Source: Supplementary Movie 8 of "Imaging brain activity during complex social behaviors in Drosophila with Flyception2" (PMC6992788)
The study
The authors track freely walking adult male Drosophila with galvanometer mirrors and image labelled brain neurons through a window in the head, in various social situations.

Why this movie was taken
It records a virgin male alone in the arena, with no female present. P1a-Gal4 drives GCaMP6s (green channel, brighter when calcium rises) and myr-tdTomato (red channel, calcium-independent reference) in P1 neurons, a male-specific fruitless-expressing cluster. Panels, left to right: arena view (blue dot, tracked centroid of the male); fly view (three bright retroreflective beads on the head coverslip); tdTomato; GCaMP6s; tdTomato with the GCaMP6s/tdTomato ratio overlaid in rainbow pseudocolour within the segmented neurons. Views are rotated and shifted so that the fly faces the bottom. A slashed-o symbol marks frames excluded from quantification for image quality. Fluorescence was acquired at 50 Hz; the playback rate is not stated. The arena is 44 × 40 mm; no scale bar is described for the movie.

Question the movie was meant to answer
What does the ratio signal in P1 neurons look like over time while a male walks alone?

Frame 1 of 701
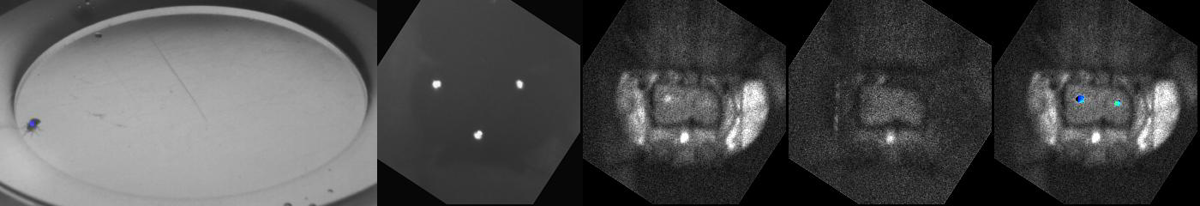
The system is a small, male-specific circuit in a walking fly. P1 neurons are fruitless-expressing cells found in both brain hemispheres. Other work shows that they combine excitatory and inhibitory pheromone signals, relayed largely from taste receptors on the legs, with other sensory input. Their activation promotes courtship and can leave a lasting state of social arousal. When they are active, calcium enters and GCaMP6s brightens, while membrane-bound tdTomato does not respond to calcium. Their ratio therefore helps separate activity from motion and focus changes as the head moves. With no female present, the recording asks how much P1 activity walking and internal state produce on their own.

At the start, the male is alone beside the arena wall, and his P1 neurons appear weakly active. GCaMP6s gives only a dim, diffuse glow through the head window, with no distinct paired spots, whereas tdTomato faintly marks at least one P1 site. The two segmented regions, one per hemisphere, sit toward the low end of the ratio scale, assuming the usual rainbow order, with one slightly higher. At such low signal, that difference could be noise or uneven focus. The bright flanking tissue and midline spot lie outside the segmented neurons, and are probably autofluorescent head structures. One frame cannot establish a baseline or show whether he is walking.

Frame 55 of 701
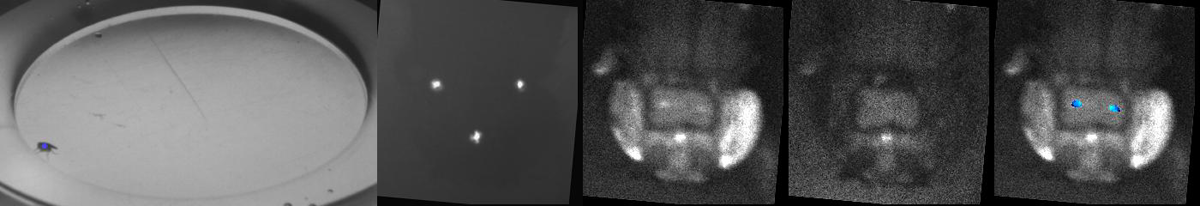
The male's P1 neurons stay weakly active while he walks a short way along the wall, slows, then turns on the spot until he faces more directly into the wall, so this bout of locomotion does not visibly recruit them. Most of his displacement comes early. GCaMP6s still shows only diffuse brain glow with no distinct P1 spots, although tdTomato marks one site and, at times, faintly its partner, so the cells are at least partly in view.

The ratio has no stable hemispheric difference. The side that was higher at the start falls below its partner almost at once, is higher again on several later occasions, and ends level with it. Such quick exchanges are easier to explain by noise or focus than by calcium, and the changing outline of the flanking tissue (probably the eyes) shows that his head is moving. About half of this interval is excluded for image quality, so P1 activity is sampled only in fragments. Without female cues, excitatory drive onto P1 is probably low, but a small calcium change could be hidden.

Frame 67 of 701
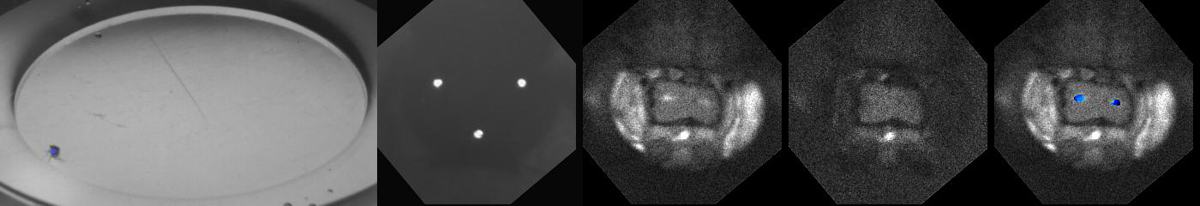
The male pivots beside the wall through roughly 40°, fastest mid-interval and then slowing, and advances only slightly, yet his P1 neurons show no sustained calcium rise. This extends the earlier result from walking to turning: neither visibly recruits the cluster. GCaMP6s still shows only diffuse brain glow, while tdTomato keeps one P1 site in view and intermittently its partner.

The ratio does swap sides during the turn. The region that is higher early on falls to the bottom of the scale while its partner rises, then both settle low. A brief turn-related hemispheric imbalance is possible, but neither GCaMP6s site brightens distinctly. The face structures also fade as tissue behind the head sharpens, suggesting that the head tilts or shifts in focus, so uneven sampling of dim cells is more likely. Steering is probably driven by other descending circuits, with P1 staying quiet without courtship cues.

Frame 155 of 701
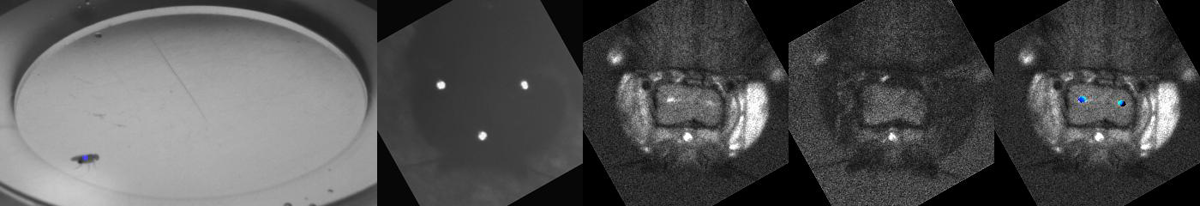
The male's P1 neurons remain weakly active as he steps, turns and finally stands side-on beside the wall. He advances briefly, rotates through roughly 100° almost in place, moves about half a body length, then stops. No phase brings a sustained, bilateral calcium rise.

The final pause gives the best test so far. With his head steadier and the tissue sharp, tdTomato resolves a compact P1 site in one hemisphere and hints at its partner, yet GCaMP6s shows no matching spot. This weakens the idea that poor focus alone hid strong activity.

The partner's ratio is mildly higher just before and during the turn, when the head is off its best focus and the partner's tdTomato reference is at its faintest; many neighbouring moments are excluded. It later falls to the bottom of the scale and partly recovers, with dips even while he stands still. A small one-sided calcium change is possible, but division by its dim tdTomato signal is the likelier cause. Without female cues, starting and stopping probably rely on other locomotor circuits, leaving P1 near rest.

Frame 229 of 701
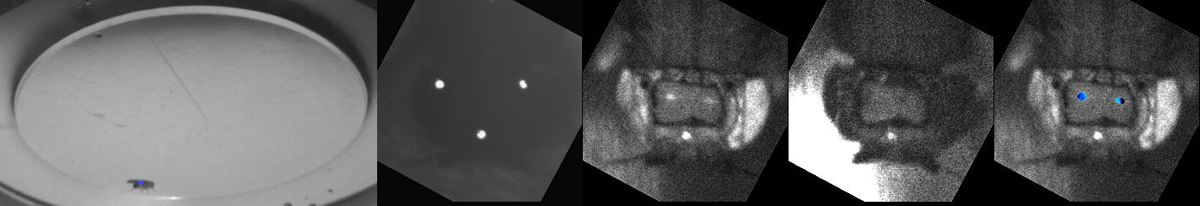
The male's P1 neurons stay weakly active through another stop-and-go bout. He stands almost still, takes a short walk, pivots with little advance, then walks on along the wall, covering nearly three body lengths in all, with no sustained bilateral ratio rise.

During the first walk tdTomato resolves both P1 sites, the clearest paired view so far, yet GCaMP6s shows no matching spots. Strong activation in both hemispheres is therefore unlikely at that moment. One side's ratio is modestly higher in parts of the first walk, during the pivot and as he moves off, then falls. Some of these rises coincide with softer tdTomato focus and others do not, and none lasts, so measurement noise is likelier than calcium, though a small one-sided response remains possible.

The final GCaMP6s flood lies outside the head, which blocks it in silhouette, so it is probably light scattered from the nearby wall. The brain's glow rises only slightly on the flooded side and the P1 ratio does not follow it. Without a female, locomotor circuits probably drive this exploration with little P1 recruitment.

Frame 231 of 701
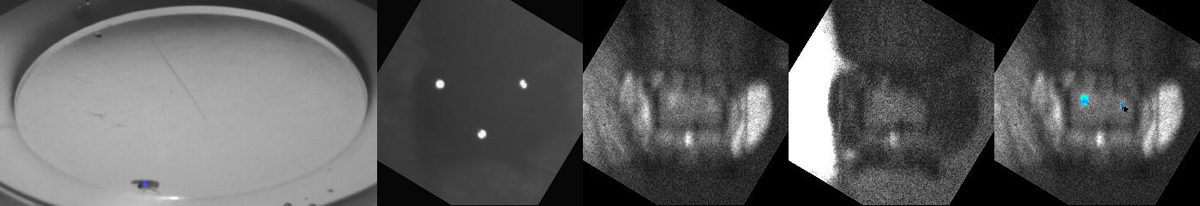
The male keeps edging along the wall, and his P1 neurons give no convincing sign of activation over this very short step. The ratio diverges between hemispheres, rising across one region while its partner drops and thins out, but GCaMP6s shows no discrete P1 spot on the rising side.

What clearly changes is the reference: the compact tdTomato site on the rising side is drawn out along the body axis into the general brain glow, and the midline spot and internal borders smear the same way. The bead triangle stays sharp and keeps its shape, so the likeliest cause is forward movement during the fluorescence exposure rather than a head tilt, and it lowers the denominator. The partner's abrupt fall also argues against calcium, because GCaMP6s usually decays over hundreds of milliseconds, although the playback interval is uncertain.

The wall-side GCaMP6s flood changes outline as he moves but stays outside the head. The brain glow rises by roughly a tenth on the flooded side, which is also the side of the ratio rise, so scattered light probably adds to the numerator. A weak one-sided response cannot be excluded, but this step adds little evidence for one.

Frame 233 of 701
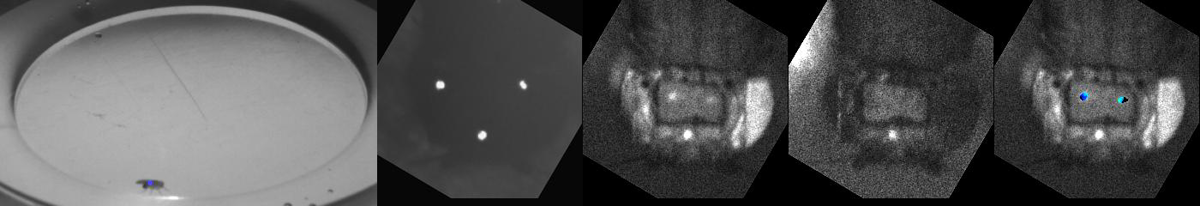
The male takes another very short step along the wall, and his P1 neurons still show no convincing activation. The apparent rise on one side reverses just as its tdTomato site re-forms as a compact spot, the midline spot becomes round again and the head's internal borders sharpen. This supports the earlier reading that movement smear had lowered the reference signal, rather than calcium entering those cells. A fall this quick would also be hard to reconcile with slow GCaMP6s decay, if these frames are closely spaced in time.

The partner's ratio returns to about its level before the smear but is patchy, and GCaMP6s shows no discrete spot in either hemisphere even with the tissue now sharp.

The wall-side GCaMP6s flood shrinks to a remnant beside the head within this step, while the slightly raised brain glow barely changes. So abrupt a loss fits changing light scatter as he moves, not neural activity. P1 therefore probably remains near rest while other circuits drive his walking.

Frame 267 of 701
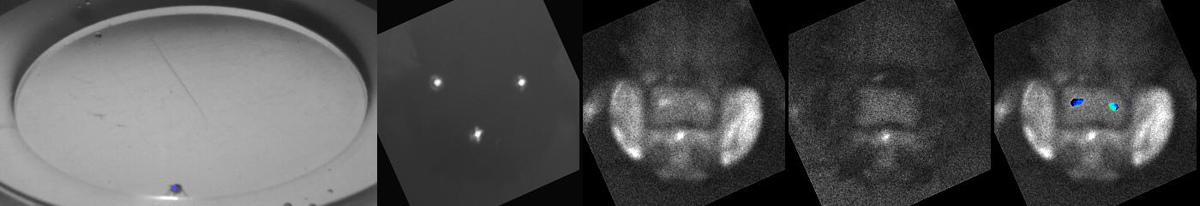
The male's P1 neurons stay near rest as he walks about a body length along the wall, slows to a stop, then pivots through roughly 50° from side-on to nearly end-on, turning toward the wall. The standing phase is the most informative. With his head steady, tdTomato holds one compact P1 site and a fainter partner, both ratios are low apart from a single-frame dip in the partner, and GCaMP6s shows no matching spots, so stopping evokes no visible response.

During the pivot the ratios separate again: one side drops while its partner rises modestly. At the same time, the compact tdTomato site smears, the brain's borders soften, and the flanking structures become two smooth, rounded lobes, strengthening their identification as eyes. His head has probably changed depth or pitched slightly as he turned to the wall, so the neurons are sampled unevenly. The partner's rise is no larger than its earlier fluctuations, although a weak one-sided calcium response remains possible. Steering circuits outside P1 probably drive this turn, as in his earlier pivots.

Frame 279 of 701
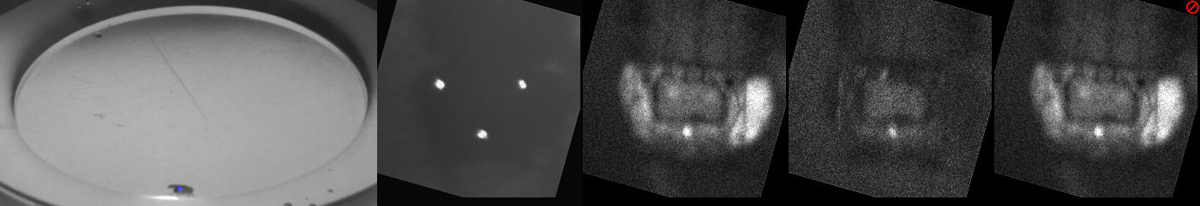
The male's P1 neurons stay near rest as he holds nearly end-on, facing largely toward the wall with little displacement, then begins to pivot away, turning by only about 20–25° by the end of the interval and still rotating. The partner side's modest ratio elevation persists while his heading is steady, then eases as the pivot begins. Mid-pivot, tdTomato resolves one P1 site and faintly its partner, yet GCaMP6s shows no matching spots. This weakens the idea that turning itself drives a one-sided P1 response, since the higher ratio neither required rotation nor grew with it.

At the end, one eye dims and narrows while the other brightens, the face structures fade and the tdTomato site blurs. His head has probably rolled or changed depth during the turn, taking the two hemispheres to different depths. Half of these moments are excluded, including the last, so P1 activity there is unknown. Steering probably continues through circuits outside P1.

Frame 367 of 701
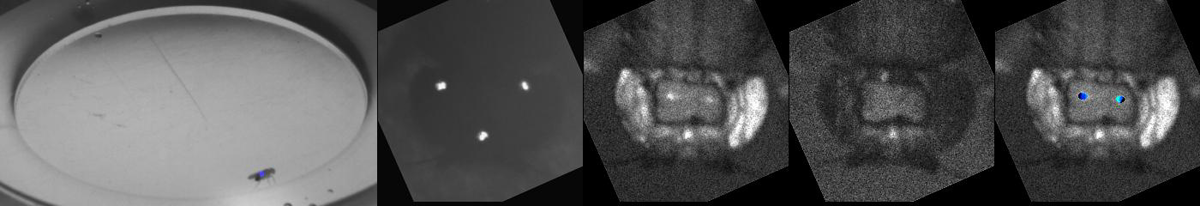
The male's P1 neurons remain weakly active as he walks along the wall, stops, then turns and walks on, giving another stop-and-go bout of roughly three body lengths without strong recruitment. Once his head comes back into usable focus, tdTomato resolves one compact P1 site and, especially during the pause, its fainter partner. GCaMP6s shows no clear matching spots. When the head is sharpest, during the pause, the compact site carries only a faint GCaMP6s excess over the surrounding glow; its tdTomato contrast is also at its strongest and its ratio stays flat, as expected of basal fluorescence.

The partner's ratio is mostly the lower of the two through walking and standing, with patchy values that are lowest toward the eye and higher toward the midline, so it does not follow locomotion. Diffuse brain glow fades toward that edge and the partner has the weaker tdTomato reference, so background within its region is the likelier cause, though a small hemispheric difference in calcium remains possible.

A bright structure beside the head shifts while he walks, holds still while he stands, then moves again, with a counterpart opposite at one moment. These are probably autofluorescent leg segments, moving with his steps. P1 does not visibly follow this stepping, consistent with walking being driven largely by other circuits.

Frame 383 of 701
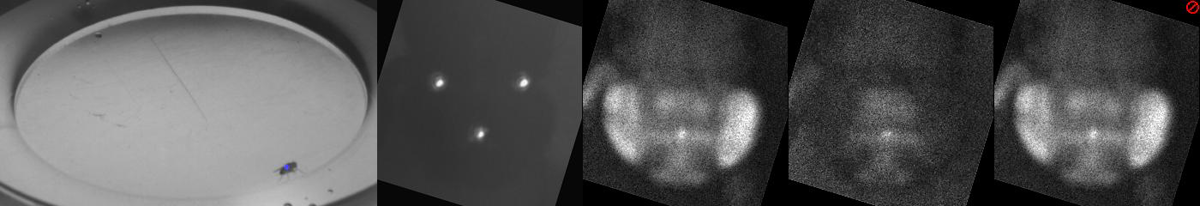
The male's P1 neurons remain weakly active as he walks about a body length along the wall while turning roughly 50°, fastest in the later half and toward the wall. While one tdTomato site stays compact, its ratio is low and GCaMP6s shows no matching spot, so walking again fails to recruit P1 visibly.

Mid-turn, the partner's ratio collapses while a third, higher patch appears near the midline, on the line between the two sites, then vanishes as the partner's signal returns. P1 sites cannot relocate this way. tdTomato is slightly above its surroundings there, so the patch may be weakly labelled neurites in the commissure that P1 neurons are known to send across the brain (PMC4749567), though brain background is also possible. A weak reference inflates the ratio, so its height is poor evidence for calcium. The first side's later modest rise accompanies softening of its tdTomato site and is equally weak evidence.

By the end, his displacement has slowed, but his eyes have become smooth lobes and tissue near the face has brightened as the brain borders dissolve. His body tilts upward in the arena view as his head turns to the wall, so he is probably raising his forebody against it and changing the brain's depth. That moment is excluded, leaving P1 activity unknown. The presumed leg segments keep shifting beside the head, consistent with continued stepping.

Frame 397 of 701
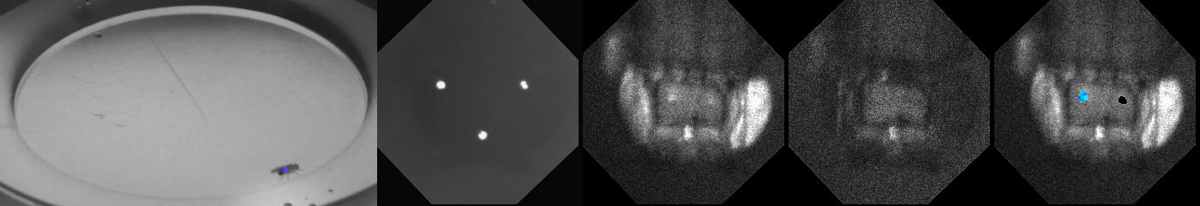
The male's P1 neurons stay near rest as he turns roughly 30° to side-on, mostly in the later half and with almost no displacement. This is another pivot without visible recruitment. His head stays blurred at first, then returns to a usable depth: the eyes regain internal structure, the brain borders sharpen, and tdTomato resolves one compact P1 site and faintly its partner. GCaMP6s shows no matching spots at either, even mid-turn. One of those sharp moments is excluded, so I give it little weight.

While both sites are segmented, each ratio is low toward the eye and higher toward the midline. This mirrored gradient probably reflects uneven tdTomato signal or brain background within the regions, rather than calcium differences between cells.

At the end, one side rises modestly while its partner falls to the bottom of the scale. The rising side's tdTomato site softens and the eye beside it dims and narrows, suggesting head roll. A weak one-sided response remains possible, but uneven sampling is likelier.

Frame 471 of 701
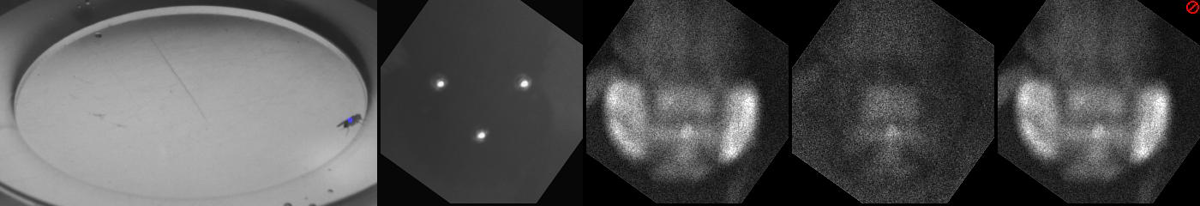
The male's P1 neurons stay near rest through one of his longest sustained walks, as he follows the curving wall for roughly four body lengths with only modest heading changes until the end, slowing briefly midway. His head stays at a usable depth for most of the walk, and tdTomato keeps one P1 site compact and its partner faintly visible, yet GCaMP6s shows no matching spots. Wall-following, common in flies in enclosed arenas (PMC3468593), therefore does not visibly recruit P1.

The earlier one-sided rise falls back as its tdTomato site re-forms, supporting uneven sampling over calcium entry. Both ratios are low mid-walk. Late in the walk the near-midline patch returns for a single moment while both lateral sites are segmented, with tdTomato above its surroundings and at the same place as before. That makes weakly labelled P1 commissural neurites likelier than random background, but its high value again rests on a weak reference.

The presumed leg segment beside the head keeps shifting as he walks and sometimes appears in both channels, which strengthens the autofluorescence reading. At the end he swings roughly 45° toward the wall and nearly stops, and his body tilts upward in the arena view as the eyes become smooth lobes and the brain borders dissolve. He is probably raising his forebody against the wall, which changes the brain's depth. That moment is excluded, so P1 activity there is unknown.

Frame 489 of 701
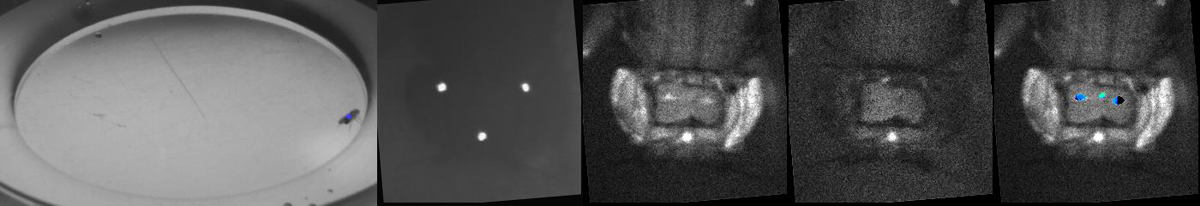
The male's P1 neurons stay near rest as he faces the wall briefly, then pivots back through roughly 50° with little displacement. His head is too blurred for quantification at several moments, though not at the very start, where both ratios are low to modest over weak references. It then returns to a usable depth as he turns from the wall: the eyes regain internal structure, the brain borders sharpen, and one P1 site condenses into a compact tdTomato streak. GCaMP6s shows no matching spot, although the midline spot, probably autofluorescent, sharpens in both channels. GCaMP6s can therefore resolve small bright structures here, making strong P1 calcium hidden by blur less likely.

The ratio at the sharpened site ends about where it began, so the return of focus reveals no hidden calcium. The third patch reappears near the midline at the place it occupied before, with tdTomato modestly above its surroundings and both lateral regions still segmented. Weakly labelled P1 commissural neurites (PMC4749567) now look likelier than brain background. Its higher ratio comes with a weak reference and lasts one frame, so it is poor evidence for activation.

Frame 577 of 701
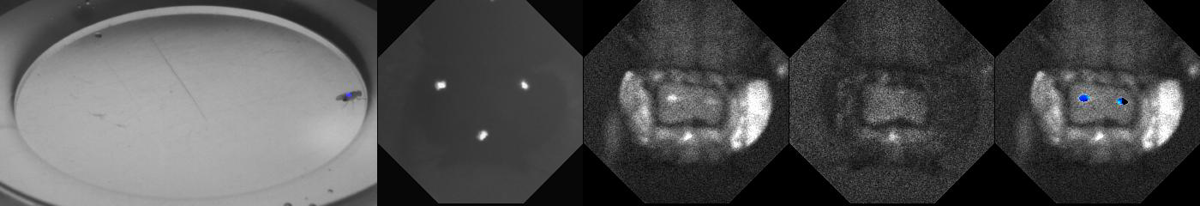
The male's P1 neurons stay near rest as he steps toward the wall, pauses, pivots to a new heading, stands almost still, then swings sharply, by about 80°, until he faces the wall. The standing phase is the most informative: his head is sharp and tdTomato resolves both P1 sites, yet GCaMP6s shows no matching spots. The partner's ratio is slightly higher and patchy while he stands, then both are low after the second pivot. That change is no larger than earlier fluctuations, so a weak calcium rise is possible but unconvincing.

The near-midline patch is not segmented again here even when both sites are clear. A thin, weakly labelled commissure could easily drop below detection, so its absence does not decide between P1 neurites and brain background. One eye stays brighter through both pivots while the two ratios remain broadly similar, so eye asymmetry is an unreliable sign of uneven P1 sampling. A fainter GCaMP6s haze appears outside his head near the wall and fades once he turns, again fitting scattered light. Several moments are excluded, mostly around the pivots.

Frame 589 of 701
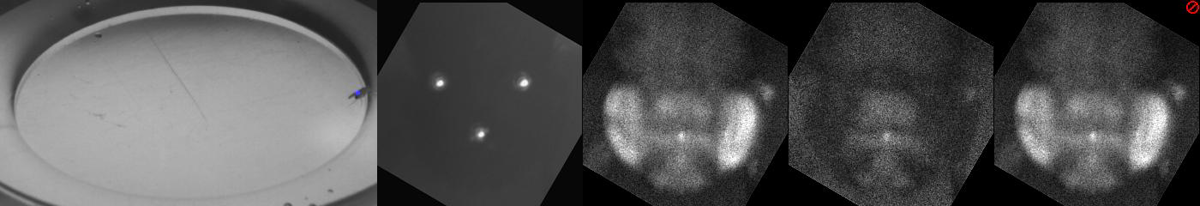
The male edges head-on into the wall, turning only about 15° and advancing less than a body length, and his P1 neurons give no visible sign of responding to this contact. Leg segments move beside his head early on, consistent with stepping. Every moment after the first is excluded, so no ratio is available and the raw channels carry the evidence. While his head is still fairly sharp, tdTomato shows one P1 site and faintly its partner, but GCaMP6s shows no matching spots; strong early activation is therefore unlikely.

Later, both P1 sites dissolve as the eyes smooth and tissue toward the face brightens. The midline spot partly sharpens again at the end, but the P1 sites do not. His body axis tilts upward in the arena view while the head keeps facing the wall, so he is probably raising his forebody against it and shifting the brain's depth. The bead spacing changes by only a few percent, which allows a modest head pitch but argues against a large one. P1 activity in this later phase is unknown.

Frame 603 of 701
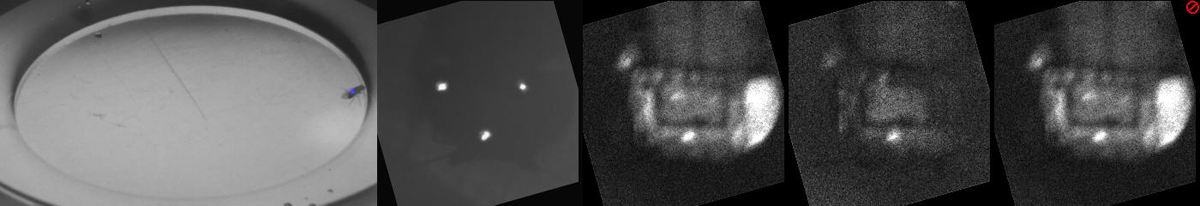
The male's P1 neurons give no convincing sign of activation as he holds against the wall, then swings away through roughly 45°, mostly in the later half and with little displacement. While he holds, his eyes stay smooth and the P1 sites do not resolve. The one quantified moment comes just before the turn: both ratios are low to modest and patchy, within their earlier range, and GCaMP6s shows no P1 spots. That argues against a strong, lasting bilateral response to the wall, although tdTomato is also weak there.

During the swing the midline spot smears, then re-forms brightly in both channels as his head steadies. By the end tdTomato again marks one P1 site, without a clear GCaMP6s match. One eye breaks into a dim, patchy outline while the other brightens, the face tissue fades, and the bead triangle skews slightly, so his head has probably rolled as he turned off the wall. The turning phase is excluded, leaving weak P1 activity there unknown.

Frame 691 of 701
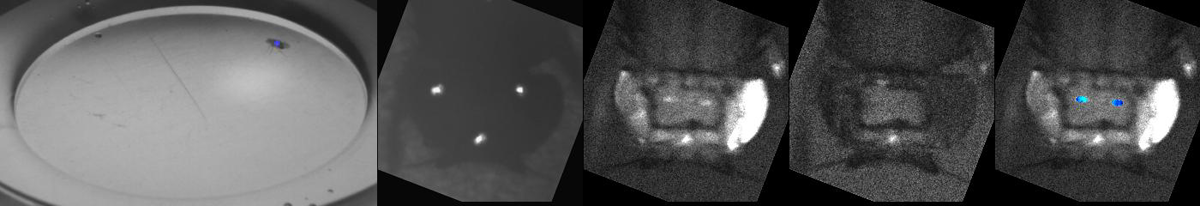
The male's P1 neurons stay near rest as he leaves the wall contact and makes his longest sustained walk so far, following the curving wall for roughly four body lengths. He first turns with little displacement, then keeps advancing while leg segments shift beside his head. As the walk begins, his eyes regain internal structure and quantification resumes. tdTomato then marks both P1 sites through most of the walk, the best paired view during prolonged locomotion. GCaMP6s shows no matching spots, making strong bilateral activation unlikely.

Both ratios rise modestly early in the walk, then one falls back while the other stays mildly higher and patchy. Walking continues throughout, so the ratio does not track it. A weak arousal-related calcium rise is possible, but the change stays within earlier fluctuations. One eye is intensely bright in tdTomato but not GCaMP6s, while both P1 sites remain visible, so its brightness reports neither calcium nor P1 visibility. Without female cues, P1 probably receives too little excitation for strong recruitment, leaving exploration to other locomotor circuits.

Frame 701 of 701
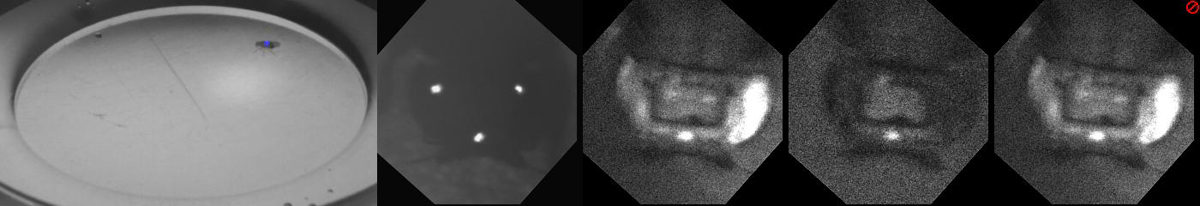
The male's P1 neurons stay near rest to the end, as he steps less than half a body length along the wall and then turns, probably by about 25°, almost entirely in the last few frames. Leg segments move beside his head as he steps. tdTomato keeps both P1 sites compact at first, yet GCaMP6s shows no matching spots. The side that was mildly higher falls toward its low partner while he is still walking and its reference is clear, which argues against a lasting hemispheric difference. Both sites again read lowest toward the eye, as expected from brain background mixing into the regions.

As the turn begins, the midline spot smears and the P1 sites blur, then partly re-form; both moments are excluded, so weak activity there is unknown.

Across the recording, walking, pausing, turning and wall contact bring no convincing sustained, bilateral P1 response. Without female cues, excitatory drive is probably too weak, though small calcium changes could be missed.

